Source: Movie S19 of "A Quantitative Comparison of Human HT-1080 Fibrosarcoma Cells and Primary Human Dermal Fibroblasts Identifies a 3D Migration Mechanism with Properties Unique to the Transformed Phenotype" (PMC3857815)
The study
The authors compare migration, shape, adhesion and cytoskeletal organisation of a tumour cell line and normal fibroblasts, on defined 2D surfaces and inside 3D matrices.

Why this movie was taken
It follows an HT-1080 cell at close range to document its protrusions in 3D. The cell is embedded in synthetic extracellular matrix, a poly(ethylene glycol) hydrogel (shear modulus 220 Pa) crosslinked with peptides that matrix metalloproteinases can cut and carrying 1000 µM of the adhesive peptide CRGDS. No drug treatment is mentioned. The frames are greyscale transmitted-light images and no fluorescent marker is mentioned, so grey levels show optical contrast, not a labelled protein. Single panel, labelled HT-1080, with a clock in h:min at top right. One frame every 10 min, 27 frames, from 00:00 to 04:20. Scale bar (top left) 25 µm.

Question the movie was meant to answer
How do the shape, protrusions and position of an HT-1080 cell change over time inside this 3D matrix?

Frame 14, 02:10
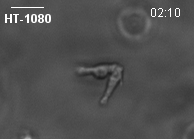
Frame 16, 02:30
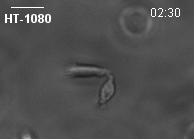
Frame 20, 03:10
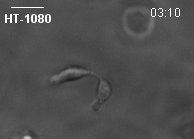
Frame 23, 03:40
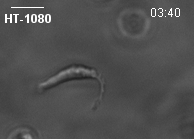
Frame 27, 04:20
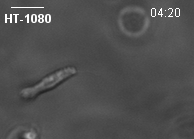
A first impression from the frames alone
A large swelling, possibly holding the nucleus, backs out of a path it had entered and re-crosses a neck that had thinned to about 2 µm. Frames: at 03:10-03:20 the oval swelling sits well inside the farthest arm, joined to the neighbouring segment only by a thin neck. At 03:30 the neck is broad and the swelling is spreading into it. By 03:40 the bulk is past the bend and only a thin thread remains. Established: the gel mesh is too tight for a cell body without cutting, so fast return suggests reuse of an already opened channel. Inference: a channel around a very thin neck stays passable, so committing bulk to a path can be reversed, and the cell avoids the splitting seen at a fork in a companion movie. Whether the bulk was squeezed from the losing arm or drawn by the winning arm is not resolved, and the nucleus is unlabelled.

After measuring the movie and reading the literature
Cell pulls a large lobe back through neck
In one tumour cell that had forked inside a gel, a large lobe joined to the rest by a neck about 2 micrometres wide emptied back into the other arm within about 20 minutes instead of splitting off; the authors already show this event as retraction of a secondary protrusion, and whether the nucleus was in the lobe is unknown.

What cannot be settled comes first: the nucleus is unlabelled, the gel is invisible, and the passage falls between two frames 10 min apart. What follows concerns one event in one cell.

The event is real. By 02:40 the HT-1080 cell has two masses joined by a thin bridge at the bend of its fork. From 02:50 to 03:20 the bridge measures about 2 µm, and the swelling in the losing arm about 8-10 µm. At 03:30 the arm side of the bridge has opened to 7-11 µm between halos while its leading side is still thin. At 03:40 the arm is a collapsed thread. Assuming round sections, the arm falls from 820 to 84 µm3 and the winning segment rises from 874 to 1332, then 1495 µm3. Roughly a quarter to nearly a half of the cell changed arms. The books do not balance exactly: total falls 12% in that step, and the arm's value jumped in the frame before, so the figures are approximate. The direction holds under a stricter boundary.

The first reader's mechanism is only partly supported. The footprint at the bend lies 92-96% on ground the cell had held, and the paper states that the mesh is tens of nanometres and that movement needs proteases. Reuse of opened space is likely, but the overlap test is weak, since frame 21 gave 69% and the bridge drifted. "Re-crossed a 2 µm neck" should read "dilated and emptied through the neck". Squeezing versus pulling is open.

The source paper shows this cell in Fig. S11B, arrows on this swelling, and calls it a secondary protrusion that retracts into the rear. The event is thus published. In Fig. S11D a flipped still that looks like frame 19 sits beside another fixed cell with DAPI in the rounded lobe; S11C shows the reverse. Here an oval feature appears in both arms at frames 14-15, so the nucleus could be in either.

The return was seen in 0 of 5 other movies: S3 resolves two forks by rear retraction without a thin bridge, S17 and S18 split, S9 shows none, S4 is not testable. Fig. S11A adds one smaller lobe returning on a thin neck.

Outside the paper, dendritic cells that fail to retract losing protrusions break into motile pieces, and neutrophil losing fronts retract to the body. Only a nucleus returned from a losing arm would be new, and this unlabelled cell cannot show it. A nuclear label, with frames every 30 s over many forks, would.

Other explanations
1. Anucleate secondary lobe, nucleus in the winning segment throughout, as the paper's wording suggests: about 0.55. For: S11C, bulge at frames 14-15. Against: S11D bottom. Needs a nuclear label.
2. The neck was thick and partly out of focus: about 0.07. Against: the thread and the swelling beside it are both sharp in frames 18-21. No z-stack, so not excluded.
3. Swelling left the focal plane instead of returning: about 0.03. Against: the winning segment gains as the arm empties and the collapsed arm stays in focus. For: the 12% drop in total at frame 23.
4. Pulled by the winning arm or squeezed by the losing arm: unresolved. The winning tip kept extending in frames 19-22; abrupt emptying fits contraction.
5. Late cytokinesis of two daughters that fuse: under 0.03; no mitotic rounding in this movie.

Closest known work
Nearest: PMC3857815 (source, opened): the same cell and the same retraction. Left over here: rough measurement of neck and transfer only.
PMC7265309 Kopf 2020 (opened): dendritic cells put protrusions into several channels and retract all but one; without microtubule/Lfc control they rupture into motile pieces. Same reunion-versus-splitting logic with mechanism; different cell, preformed channels.
PMC10150694 Hadjitheodorou (opened): neutrophil losing front retracts to the cell body, myosin gathers there after the decision; nucleus usually behind the fork. No bulk crossing a thin neck in the passages read.
PMC12757058 (opened, passages): branched cells, arms compete in seesaw fashion and losing arms retract; concerns protrusive activity, not bulk.
PMC10723291 (not opened, abstract opening only): Rac pathway prevents fragmentation of a migrating C. elegans cell.
Yount 2007 on IMMPs: known only through the source paper.

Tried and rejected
Threshold segmentation broke the swelling into pieces, so widths follow hand-placed centrelines, a source of operator error. The bright spot of frame 21 could not be tracked: later frames have several equal peaks in the segment, so it is no evidence that a nucleolus moved. The rise in arm volume in frame 22 is not read as inflow; it shows the error of the method. The match of the S11D inset to frame 19 was not tested by correlation. Searches on IMMPs, microtrack reuse, nuclear path choice and HT-1080 nuclear reversal gave no closer case.

